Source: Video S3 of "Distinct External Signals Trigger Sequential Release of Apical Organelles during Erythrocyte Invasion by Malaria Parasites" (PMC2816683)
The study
The authors work with the blood stage of Plasmodium falciparum (strain 3D7) in culture. They use live imaging and flow cytometry to study calcium inside merozoites, the parasite form that invades erythrocytes, and ask whether it is linked to the secretion of proteins from the parasite's apical organelles.

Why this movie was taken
It is part of the basic description of calcium during schizont rupture and invasion, with no drug treatment. Late-stage schizonts (infected erythrocytes holding developed merozoites) were loaded with the calcium dye Fluo-4AM, mixed with unlabelled, uninfected erythrocytes in complete RPMI medium and placed in a Dvorak chamber on a temperature-controlled confocal stage (63x lens, low-power 488 nm excitation). Single panel: DIC (grey) merged with Fluo-4 fluorescence (green, brighter when free calcium is higher). Videos S1 and S2 show the DIC and fluorescence separately. Images were acquired every 2 s; no clock or scale bar is visible in the two frames supplied.

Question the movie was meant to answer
What is the calcium signal in merozoites after they leave the schizont, and does it differ or change over time in those that contact or enter erythrocytes and those that do not?

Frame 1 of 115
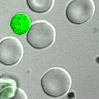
A mature schizont is still holding its merozoites inside two enclosures, the parasitophorous vacuole membrane and the host erythrocyte membrane, so egress has not yet happened. It is the compact, round, strongly Fluo-4-positive cell touching an uninfected erythrocyte. Its signal fills the whole cell outline with only fine graininess, so dye probably lies in the remaining host compartment as well as in the packed merozoites, which cannot be resolved individually here. The cell is round and about three quarters of its neighbours' diameter, consistent with a late schizont close to rupture.

From other work, parasite kinases and proteases break down both membranes, and the released merozoites have only minutes to find an erythrocyte, reorient their apical end toward it and enter. Entry depends on adhesins and other proteins secreted from micronemes and rhoptries, and calcium is a candidate trigger for that secretion. The movie asks whether free calcium in released merozoites changes over time, and whether it differs between those that engage a cell and those that do not.

The surrounding erythrocytes are unlabelled, smooth and undeformed by parasites, so they are potential targets, with any later Fluo-4 spot on them likely to be a merozoite. Brightness also reflects dye load and the number of stacked parasites, so this frame alone cannot give a calcium level. Only a few per cent of the schizont's Fluo-4 signal is at the recording ceiling, however, so a further rise could still be seen. The weakly fluorescent, irregular body near the edge is of uncertain identity.

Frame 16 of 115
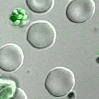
The schizont's enclosing membranes fail in two steps, a sudden Fluo-4 flash and then loss of the filling signal, so egress is under way. Its brightness is steady for about 26 s. At 28 s the whole cell brightens within one 2 s interval to at least 1.5 times its resting level, reaching the recording ceiling over most of its area, while it is still intact and round. By 30 s the signal has fallen to about a fifth of the resting level, and seven or eight separate Fluo-4-positive merozoites are visible around a dark body, probably the residual body with haemozoin.

In other work the same brief Fluo-4 peak comes a few seconds before egress, is absent without external calcium, and is read as calcium entering through pores in the host membrane before dye leaks out (PMC3564835). That fits the whole-cell flash and immediate loss here, with dye and probably haemoglobin escaping through the opened membrane. Most of the schizont's brightness therefore probably came from the space around the parasites. Calcium release inside the merozoites could contribute to the flash, but they cannot be separated from their surroundings at that moment.

A faint outline around the cluster is probably the leaky host membrane, still confining it. The merozoites remain bunched, and the cluster has come away from the neighbouring erythrocyte. Schizonts commonly carry 16 or more merozoites, so others are probably out of focus. A faint fluorescent speck at the far edge was present before the flash, so it did not come from this schizont. No merozoite is attached to an erythrocyte yet.

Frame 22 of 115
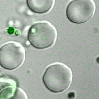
The schizont completes egress: its merozoites stay bunched for about 2 s, one squeezes out toward the neighbouring erythrocyte, and within another 4 s the rest scatter. The leaky outer membrane therefore still confined them after the dye had gone. Such rapid dispersal suggests stored mechanical energy, probably from the recoiling host membrane, more than merozoite motility.

The dark residual body is left behind, strongly Fluo-4-positive, with a fluorescent body beside it. Merozoites now lie against at least two erythrocytes, placing adhesins within reach of receptors. One is over the nearest cell, but it arrived within about 2 s, so it is probably on the surface; the cell shows no clear deformation or entry.

That merozoite is still weakly Fluo-4-positive, whereas several others look pale and blurred. Because the confocal section excludes out-of-focus signal, their paleness does not establish lower calcium.

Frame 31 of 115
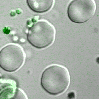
The merozoites are now sampling erythrocyte surfaces, and most contacts are brief. Those lying over the lower-left erythrocyte are gone from it by the end of these 18 s, and the one over the nearest cell shifts and then disappears from that position, which supports surface contact rather than entry. Diffusion and local flow could carry them, so their movement is not evidence of active motility. In roughly the last 6 s, a small group gathers along one edge of the nearest cell, probably held by weak adhesin–receptor binding. The rim there looks slightly flattened, but overlapping parasites make deformation uncertain, and no entry is visible.

The gathered merozoites are clearly Fluo-4-positive, but so are two well-focused merozoites touching no erythrocyte. Contact is therefore not needed for a detectable signal, and no contact-specific rise is evident yet. Pale merozoites persist beside fluorescent ones, still mostly blurred, so focus remains a likely explanation. The residual body stays strongly fluorescent, probably from retained dye, so its brightness cannot be read as merozoite calcium.

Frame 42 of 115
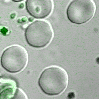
The merozoites keep making loose, short-lived contacts. The group at the nearest erythrocyte spreads within about 8 s into a row of four along its rim, then most of the row shifts away from the cell, as weak, reversible adhesin binding or mere crowding would allow. The rim there is smooth again, and an unoccupied erythrocyte also shows an angular outline, so the earlier flattening was probably not a response to the parasites.

In the last few seconds the erythrocyte above drifts against this cell, and Fluo-4-positive merozoites appear over it, one remaining. It may be the pale body seen there earlier coming into focus, or the row's fourth member, which disappears as the cells meet. With no visible entry, it is more likely on the surface than inside.

Merozoites touching a cell and free ones have overlapping, fluctuating signals, so no sustained contact-specific calcium rise is evident. Near the residual body, pale merozoites become fluorescent as they sharpen, supporting focus as the main cause of their paleness.

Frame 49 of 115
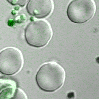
One merozoite now holds a more lasting position, in the cleft where the two neighbouring erythrocytes meet, remaining there for about 14 s while others rearrange nearby. This could be sustained adhesin–receptor attachment, but the narrow gap could also trap it. The upper cell's rim looks notched beside it only momentarily, so neither sustained deformation nor entry is established.

The merozoite over that upper erythrocyte shifts gradually toward its lower edge and changes focus, favouring a mobile surface contact over an internalised parasite. Elsewhere a pale body crosses the lower cell's rim and leaves within seconds. At the top, another erythrocyte drifts in with Fluo-4-positive merozoites on and beside it; its uneven edge could be deformation or overlap.

The merozoite in the cleft keeps a detectable Fluo-4 signal, much like its free neighbours, with no clear rise as contact continues. The residual body drifts back among the merozoites, consistent with passive movement by local flow.

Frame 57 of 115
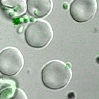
A merozoite reaches the isolated lower erythrocyte and begins exploring its surface. It appears as a pale, blurred body near the rim, sharpens as it separates, then touches the cell and travels around the edge over about 8 s, ending across the rim. Weak, reversible adhesin binding would allow such rolling, although the erythrocyte itself drifts and may rotate. The overlap could be an early indentation, but it appears only in this last moment, so entry is not established. Fluo-4 becomes clear around contact, just as the parasite comes into focus, then fluctuates; this cannot be taken as a contact-triggered calcium rise.

The cleft merozoite has now stayed about 30 s, strengthening the case for attachment or trapping, still without sustained brightening. The one over the upper erythrocyte also persists, with no entry seen. A clearly fluorescent free merozoite near another cell again shows that contact is unnecessary for signal. At the cluster's edge, an erythrocyte sweeps over several merozoites within seconds; its irregular outline probably reflects tilt or overlap rather than a parasite-induced response.

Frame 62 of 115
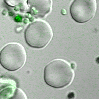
The erythrocyte above the cleft abruptly deforms, the clearest host-cell response so far. It stays smooth for about 6 s, then within 4 s its rim becomes angular and scalloped while several merozoites crowd its lower edge. In other work, strong adhesin binding and the parasite's actomyosin motor wrap and distort the erythrocyte just before entry, so one of these merozoites may be engaging it actively. Pushing or tilting by the neighbouring cell could contribute, and no parasite is seen entering. The adjoining lower cell, also touched by the cleft merozoite for about 40 s, shows no comparable change.

At the isolated erythrocyte, the merozoite has moved back outside the rim, so the earlier overlap was not entry. It then travels with the drifting cell, which supports real attachment. Its Fluo-4 signal drops by roughly 40% within 2 s, at about 118 s, and stays at the lower level, before its host has deformed. This could be a calcium fall after attachment, but the parasite darkens in the transmitted image at the same moment, so a shift in focus is as likely. A free merozoite stays fluorescent. The parasites at the deforming cell show no distinct, sustained brightening, so deformation has no clear calcium signature here.

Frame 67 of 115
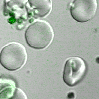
The isolated erythrocyte now deforms violently around its attached merozoite. For about 6 s the pair changes little, apart from a shallow dip in the rim at the contact. Within the next 4 s the cell collapses into a narrow, folded profile, then swings across the merozoite, leaving it in a crease. The merozoite barely moves. Tilting onto edge could explain part of this, but the fold running to the parasite favours active wrapping. In other work, strong adhesin binding and the merozoite's actomyosin motor drive such deformation during apical reorientation, before entry, which is not visible here. Its Fluo-4 signal stays weak, with no clear flash before or during the response.

The scalloping of the upper erythrocyte smooths within 2 s and its outline keeps shifting, so it was a weaker sign of engagement than I suggested. The free merozoite reaches another erythrocyte's rim, where a small notch appears; its signal does not clearly rise on contact.

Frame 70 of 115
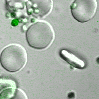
The engaged erythrocyte stays strongly distorted for another 2 s, with creases converging on the merozoite, as expected if the parasite is pulling or wrapping membrane around itself. Over the next 4 s the cell turns edge-on, and its creases give way to a straight, smooth profile about as long as a neighbouring cell is wide. This suggests it has largely regained its disc shape, and that rotation explained more of the earlier narrowing than I allowed.

The side view shows the merozoite protruding from one face, so it remains attached outside and has not visibly entered. The rotation could come from parasite-driven forces or flow. Its Fluo-4 signal fluctuates weakly, without a clear flash, though tilt and focus could mask a small change.

The merozoite at the upper-right erythrocyte moves from just outside to across the rim, which could be surface overlap. Its Fluo-4 becomes clearer before that, probably partly through focus. The cleft merozoite stays in place, still fluorescent.

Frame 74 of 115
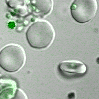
The engaged merozoite may now be starting to enter its erythrocyte. The parasite protruding from the cell's face shrinks from view within 2 s and is gone from the outside by 4 s, while a faint Fluo-4 patch appears within the cell's outline at the same place. The cell then tilts open over the last 4 s, revealing a central hollow with a weakly fluorescent spot and a crease along its lower side. In other work, internalisation follows deformation after a brief rest and itself takes about 10 s (PMC4344246), so the timing is possible. However, rotation could equally have carried an attached parasite onto the cell's face, and no constriction at an entry point is visible. Its Fluo-4 remains at the lower level it had during deformation, without a flash.

The merozoite at the upper-right erythrocyte shifts from straddling the rim to just inside it and looks rounder and more clearly fluorescent, but that cell stays smooth, so surface overlap and better focus are sufficient explanations. The cleft merozoite persists without sustained brightening.

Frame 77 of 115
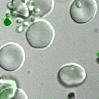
The engaged erythrocyte is recovering from its deformation, with its merozoite still at one place near the rim. Over 6 s the narrow, creased cell opens into a broad oval and its long fold fades. Most of the widening is on the side away from the parasite, which suggests membrane unfolding as well as tilting. In other work, erythrocytes often relax around the time of entry, so the timing is compatible with invasion. The merozoite now lies just inside the outline, beside a small pucker that could mark an entry point, but a parasite pressed onto the surface would look similar. Its Fluo-4 signal recovers slightly, to about a third above its level during deformation, still below that at first contact. This is a gradual change, not a flash, and the turning cell may simply be bringing the parasite back into focus.

The merozoite on the upper-right erythrocyte moves about its own width farther over the cell, clearly fluorescent, while its host stays smooth; gliding or passive movement across the surface is likelier than entry. In the cluster, one crowded erythrocyte becomes sharply folded, perhaps through parasite engagement or tilting, while the cleft merozoite stays put without brightening.

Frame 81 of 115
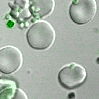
The crowded erythrocyte in the cluster is now deforming strongly. Over 8 s its single sharp fold gives way to changing lobes and dents, different every 2 s, with several merozoites at its margins. Tilting alone would not easily produce such lobes, so at least one parasite is probably pulling or wrapping its membrane. Two merozoites beside it look brilliant, but this is refraction in the transmitted image: their Fluo-4 is no stronger than that of the cleft merozoite, so they give no sign of raised calcium next to the deforming cell.

On the upper-right erythrocyte, the merozoite moves inward, holds position for about 4 s, then shifts back to the rim within 2 s while its host stays smooth. That reversal favours a loosely held parasite on the surface. Its Fluo-4 appearance changes along with focus.

The isolated erythrocyte continues opening, but keeps a blunt corner opposite its merozoite. The parasite now sits in a small bulge at the rim, less clearly inside than at frame 77, so entry remains unproven. Its Fluo-4 climbs to nearly its first-contact level by about 158 s, then falls by about a third within 2 s. This is too small and too mixed with changes in tilt to count as a flash.

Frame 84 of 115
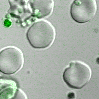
The engaged erythrocyte has largely regained its disc shape, and its remaining distortion is now concentrated around the merozoite. Within 2 s the cell opens from an oval to a nearly round outline, keeping a blunt corner opposite the parasite. A crease then runs inward beside the merozoite for a single frame, and as it fades the rim sharpens into a step-like notch. This local puckering fits a parasite anchored to the membrane and perhaps pushing in, but it still lies at the rim, so neither a surface pocket nor partial entry can be excluded. Entry may therefore not have begun when I suggested it at frame 74. Its Fluo-4 is faintly visible, then weaker as the notch forms, with no flash.

The upper-right merozoite slips back inside its smooth host's outline, clearly fluorescent, supporting reversible surface movement. In the cluster, the lobed erythrocyte keeps changing shape. The clearest merozoite Fluo-4 signal there now comes from parasites crowded at the lower edge of the erythrocyte above the cleft; because they overlap, their combined brightness need not mean higher calcium in any one.

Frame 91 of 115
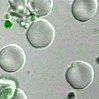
The engaged erythrocyte continues to relax while its merozoite settles deeper at the rim, which strengthens the case for entry without proving it. Over 14 s the step-like notch becomes shallower and the cell outline begins to close around the parasite, now a small rounded body just within it. The blunt corner opposite softens into shorter flat edges. A merozoite being drawn through a tight junction would look like this, but so would one held in a surface pocket, and the pace is slow for an internalisation that usually takes about 10 s (PMC4344246). Its Fluo-4 settles at about half its first-contact level, without a flash.

The upper-right merozoite travels over its smooth host and passes out of view, so its fate is unknown. In the cluster, the distorted erythrocyte keeps its creases, and a small round body begins to stand out within its outline, weakly Fluo-4-positive. The merozoites crowded at the lower edge of the erythrocyte above the cleft remain the brightest group there, although that cell's outline stays mostly smooth. The cleft merozoite remains nearby after roughly 100 s with its signal unchanged, arguing that prolonged contact alone does not lead to invasion.

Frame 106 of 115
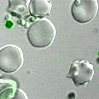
The engaged erythrocyte is undergoing echinocytosis, the spiky crenation that in other work starts about half a minute after entry is complete (PMC4344246). Its outline stays nearly smooth for about 10 s, becomes angular over the next 10 s, then sprouts spicules all round within another 10 s, roughly 70 s after the violent deformation. This whole-cell response differs from the earlier folding around the parasite. It probably reflects ion and water loss or calcium entry after rhoptry discharge, but the unloaded host cannot report its calcium. Because crenation also occurs when tight-junction formation and entry are blocked but rhoptries still discharge (PMC4344246), it supports committed attachment without proving entry. The merozoite remains at the rim until the spicules obscure it. Its Fluo-4 stays near half its first-contact level, then fades further as the spicules close over it, without a flash.

The erythrocyte above the cleft also crenates, so its earlier scalloping was probably more meaningful than I later allowed, though which parasite engaged it is unclear. In the distorted cluster erythrocyte, a round, steadily Fluo-4-positive body now sits fixed within a ring-like pit. It is probably a merozoite lodged in or just inside the surface, making this a third responding host. Smooth neighbours argue against a general osmotic effect. On the upper-right cell, a fluorescent merozoite reappears, wanders inward and returns to the rim, while its host stays smooth, showing that merozoite signal alone does not mark engagement.

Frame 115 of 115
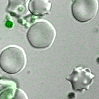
The engaged erythrocyte completes its crenation. Its spicules lengthen and sharpen over about 10 s, including two on the face toward us, then keep much the same arrangement for the last 8 s. This plateau suggests the membrane has reached a temporary spiky equilibrium, probably through altered ion and water balance. A small, ring-like body at the rim could be the merozoite or a looped spicule. The merozoite's Fluo-4 is now close to background, so its calcium may have fallen or it may have turned or moved out of focus; entry remains unproven.

The crenated erythrocyte above the cleft also keeps its spicules, while the lower cell stays smooth despite prolonged parasite contact. The cleft merozoite blurs in the transmitted image but keeps its Fluo-4 signal. On the distorted cluster cell, the pitted round body stays fixed and about as fluorescent as its unengaged neighbours, so a lodged parasite need not lose its signal; whether it is inside or on top is unclear. The upper-right merozoite slips to the edge of view within a few seconds, leaving its visible host smooth.

Overall, free and loosely contacting merozoites keep overlapping, fluctuating Fluo-4 signals to the end. The engaged one started in that range and lost most of its signal in steps, with no flash detected, though focus and 2 s sampling could hide a brief or local rise.

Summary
A mature schizont releases merozoites that sample erythrocytes, with one clearly followed as it engages a host. The schizont is steady for about 26 s, flashes in Fluo-4 at 28 s to at least 1.5 times its resting level, and by 30 s falls to about a fifth of that level. This fits calcium entry through a porated host membrane followed by dye loss (PMC3564835). The merozoites disperse by about 42 s, probably through membrane recoil. Most contacts are then brief or reversible, as weak adhesin binding would allow, though drift contributes. At about 104–110 s a merozoite reaches an isolated erythrocyte. By about 132 s that cell folds strongly around it, consistent in other work with tight adhesin binding and actomyosin force before entry. The cell largely regains its disc shape by about 166 s while the parasite stays at the rim. From roughly 190 to 210 s it crenates, and its spicules lengthen and then hold until 228 s. A second erythrocyte also crenates, and a third, lobed one holds a body in a pit. The delay suggests that brief mechanical wrapping is followed by a slower change in host ion and water balance, perhaps started by rhoptry discharge or parasite entry. Entry itself is never clearly seen.

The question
The movie answers this partly. Released merozoites keep a detectable, variable Fluo-4 signal (frames 22–115), so they do not need contact to show it, and free and touching parasites overlap (frames 31–57). The engaged merozoite starts in that range, drops by about 40% within 2 s (frame 60, before its host deforms), stays there through deformation (frames 66–74), recovers partly as the cell unfolds (frames 75–80), settles at about half (frames 81–104), and is close to background within the crenated cell (frames 107–115). No flash accompanies contact, deformation or crenation. The cleft merozoite and the one on the smooth upper-right cell keep much stronger signals when in focus, and the residual body does not fade, so general bleaching is an unlikely cause. This fits calcium falling after engagement, but focus, dye loss and the crenated host could contribute, and the body lodged in the third cell stays fluorescent. With one clearly followed engagement, no proven entry and 2 s sampling, the movie cannot separate invaders from non-invaders or exclude brief or local rises.

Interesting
1. The largest Fluo-4 change comes before release: the intact schizont flashes and loses its filling signal within about 4 s, while its merozoites stay confined for several seconds more (frames 14–19). The host membrane probably becomes leaky before it ruptures. I am confident of the sequence and moderately so of the cause; calcium release inside the parasites could add to the flash. Calcium-free medium, membrane labels and a calcium-insensitive dye would separate these.

2. The residual body stays several times brighter than individual merozoites throughout (frames 22–115). It may retain dye or calcium within a surviving membrane. I am confident of the persistence, not its cause. A ratiometric indicator, a membrane marker and ionophore with calcium chelation would test it.

3. Long contact does not predict a host response: the lower erythrocyte stays smooth beside the cleft merozoite, while the isolated cell folds and crenates (frames 49–115). The cleft merozoite also keeps its Fluo-4 while the engaged one loses it. That merozoite may be trapped, misoriented or spent, or its host less receptive. I am confident of the difference, less so of the cause. Apical markers, a rhoptry-secretion reporter and optical-tweezer transfer of merozoites between hosts would help, and host-loaded calcium dye would test the crenation signal.

